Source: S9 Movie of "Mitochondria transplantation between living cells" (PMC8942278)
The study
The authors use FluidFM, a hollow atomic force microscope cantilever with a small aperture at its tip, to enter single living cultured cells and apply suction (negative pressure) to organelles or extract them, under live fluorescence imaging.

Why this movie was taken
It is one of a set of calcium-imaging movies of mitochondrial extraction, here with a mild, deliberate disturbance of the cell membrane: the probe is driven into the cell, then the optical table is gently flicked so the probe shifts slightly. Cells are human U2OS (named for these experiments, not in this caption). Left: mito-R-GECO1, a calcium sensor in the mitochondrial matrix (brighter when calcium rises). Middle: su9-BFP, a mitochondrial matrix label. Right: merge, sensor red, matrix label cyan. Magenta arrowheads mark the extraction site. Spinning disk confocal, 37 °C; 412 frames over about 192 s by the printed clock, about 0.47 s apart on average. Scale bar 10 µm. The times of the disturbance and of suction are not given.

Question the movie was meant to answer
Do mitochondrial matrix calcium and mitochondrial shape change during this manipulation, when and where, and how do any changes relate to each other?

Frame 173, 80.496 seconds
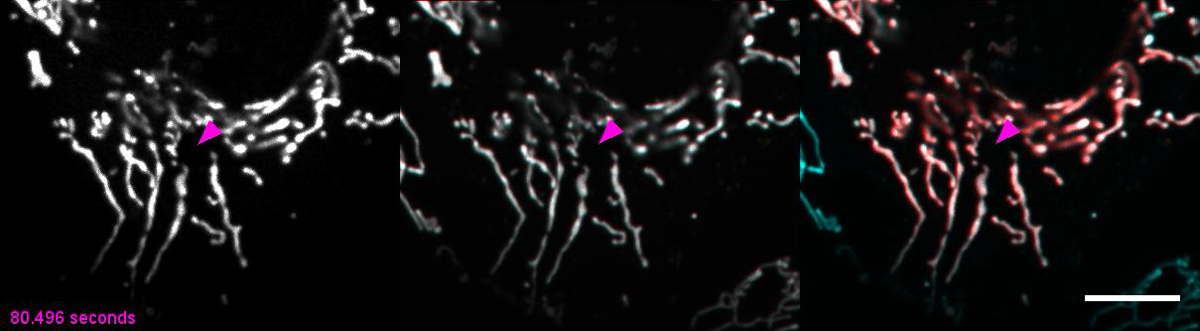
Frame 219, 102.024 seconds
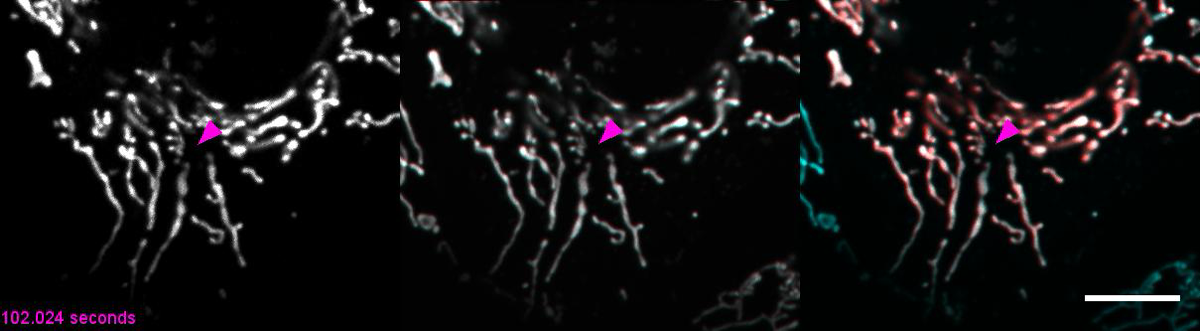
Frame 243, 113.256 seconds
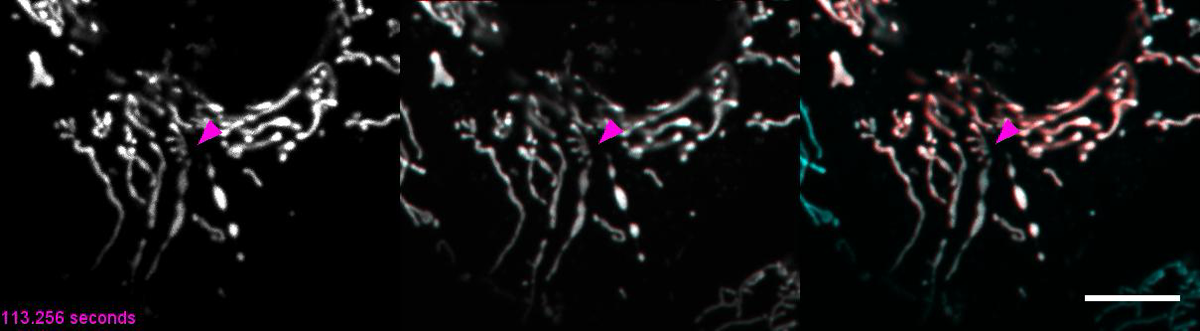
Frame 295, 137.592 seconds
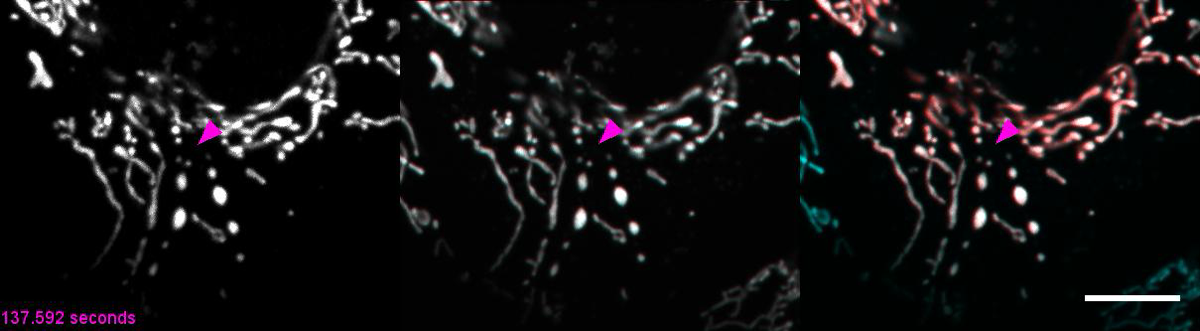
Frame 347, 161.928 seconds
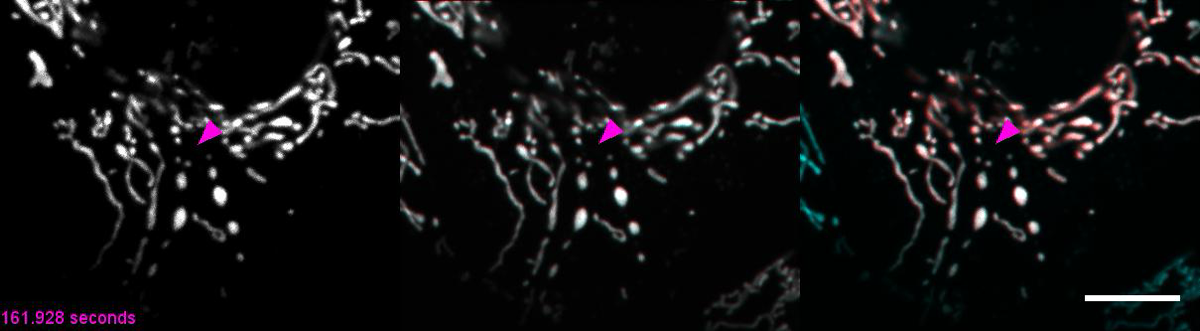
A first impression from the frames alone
A second local collapse coincides with a small cell-wide calcium rise and with rounding of the already formed pearl. Seen: between about 114 and 121 s the comb-like row breaks, the middle tubule contracts into beads, and the largest pearl of the first chain, still elongated at 115 s, is distinctly rounder at 120.7 s. The notes place a small diffuse sensor rise from about 116.5 s. Three structures around the probe change together, which argues for one local event. Inference: a renewed probe movement or loss of tension could produce both leak and collapse; calcium entering could trigger the collapse; or, less likely because matrix markers stay in the pearls, the collapsing mitochondria could release some stored calcium. The first collapse had no detectable calcium rise, so the two collapses may have different causes or a shared mechanical one.

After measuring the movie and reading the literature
Local jerk, small calcium rise, then mitochondrial beading
In one cell, mitochondrial pieces beside the probe jerked apart, a small calcium signal spread and a nearby mitochondrion beaded within a few frames; an earlier jerk and beading in the same cell showed no visible calcium rise, but what caused either collapse was not tested.

The cause of this event could not be tested: probe position and pressure are not shown and the sensor display is clipped at black. What follows is one event in one cell.

Three of the four reported changes are seen together. The row beside the probe breaks at frames 245-247; a weak diffuse sensor signal begins at 247 and crosses the nucleus by 250-254; the middle tubule beads abruptly from 251, after a slight drift beginning about 246. The haze is not stray light, because the matrix channel in the same pixels is flat. It peaks at 14% of the first rise. The fourth change, rounding of the older pearl, was already under way: its rate shows no step at this moment, although a modest acceleration is not excluded.

The movie contains its own comparison. Both collapses, 2 of 2, follow a jump of the row by four to five frames, but only 1 of 2 has a visible calcium rise. The first collapse still took place with matrix calcium raised above rest, so it was not calcium-free. Earlier, the middle tubule had stood at four to five times its resting signal for over a minute without abrupt beading, and the measured control tubule never beaded. At these levels, in this cell, calcium alone was not enough.

A mechanical event with two consequences, leak and changed pull, is my best reading at about 50%. Several results weaken it. Only 2 of 4 late jumps were followed by beading and 1 of 4 by haze; the early jumps gave no beading. Haze onset near some jump would occur by chance about 15% of the time. A smaller late haze bump had no jump. Calcium could have helped: the middle tubule's ratio rose 6% before it beaded, and in S8 strong calcium was followed by cell-wide rounding. Release from the torn comb pieces is also possible.

Other movies add little. None of 3 calcium movies repeats the conjunction. S10 pearls with EGTA and no haze step, but the haze test is blind in S7 and S8.

The paper already concludes that pearling is calcium-independent. S6A shows this cell, and its control trace turns upward at the end, matching the second rise, without comment. Its time axis seems compressed about 4.7-fold against the movie clock, so frame order is safer than seconds. What remains new is small: a within-cell pair of collapses, one with and one without a visible calcium rise.

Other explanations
1. Calcium triggers or helps the second collapse (about 22%). For: haze and the middle tubule's ratio (+6%) rise about 4 frames before abrupt beading; in S8 a large calcium rise is followed by cell-wide rounding, 1 of 1, so calcium can reshape mitochondria. Against: in this cell the larger first rise did not bead the same tubule; the measured control tubule kept its shape. It had uneven bulges before collapse, so a lowered threshold is possible. Needed: chelator with the same tug, logged pressure; not possible here.

2. Coincidence with an independent calcium transient (about 18%). For: the late bump without a jump; the 15% chance estimate; 3 of 4 late jumps without haze. Against: onset within 1-2 frames of the comb break.

3. Calcium released by mitochondria (about 7%). Release by the middle tubule's collapse is unlikely because haze precedes the abrupt beading. Release from the torn comb pieces is not excluded, since they break just before the haze.

4. Stray mitochondrial light or display artefact (under 3%). Against: flat matrix channel in the same pixels, no signal outside the cell, dark patch spared in the nucleus. Clipping still distorts the apparent onset and origin.

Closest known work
Nearest: PMC8942278 (source, opened): pulling causes pearling without need of calcium; the same cell is in S6A. Left as new: the order of the second collapse and rise, and the within-cell pair of collapses with and without a visible rise (n = 1 cell).

PMC13627768 (opened, passages): review; calcium loading drives rapid pearling, and mechanical pearling without a detectable calcium rise also exists. Both routes known; no such paired case in the passages read.

PMC7044169 (opened, passages): wounding of worm skin fragments mitochondria through cytosolic calcium and MIRO-1, not DRP-1. Same injury-calcium-rounding link, but widespread.

PMC5472732 (opened, passages): inner-compartment constriction needing calcium/potassium entry; no mechanical trigger.

Abstracts only: PMC5679753 and PMC10998583, force-induced mitochondrial fission.

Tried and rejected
- Pearl rounding as a new event: no step in rate, though a modest acceleration is not excluded.
- Stray light: matrix channel flat.
- Origin of the second haze: biased by clipping; not claimed.
- Nuclear haze as a negative in S7 and S8: withdrawn, the nucleus is clipped and failed to respond in S8. S10 is unclipped (5.09 at frame 73, 4.98 at 91), but has no positive control and was sampled every 6 frames.
- S7 mitochondrial ratio drifts from 0.45 to 0.61 without a step at pearling; S10 drifts from 0.55 to 0.70. Both are slow and compatible with matrix-label fading.
- Comb-then-beading order in S7 and S10: the automatic step test picked frame 28, not pearling, so it was not tested there.
- Ratio in pearls after frame 252: saturated, not used. Lower-right cytoplasm box: contaminated by a mitochondrion.
- Global registration: flagged nothing even at probe entry.

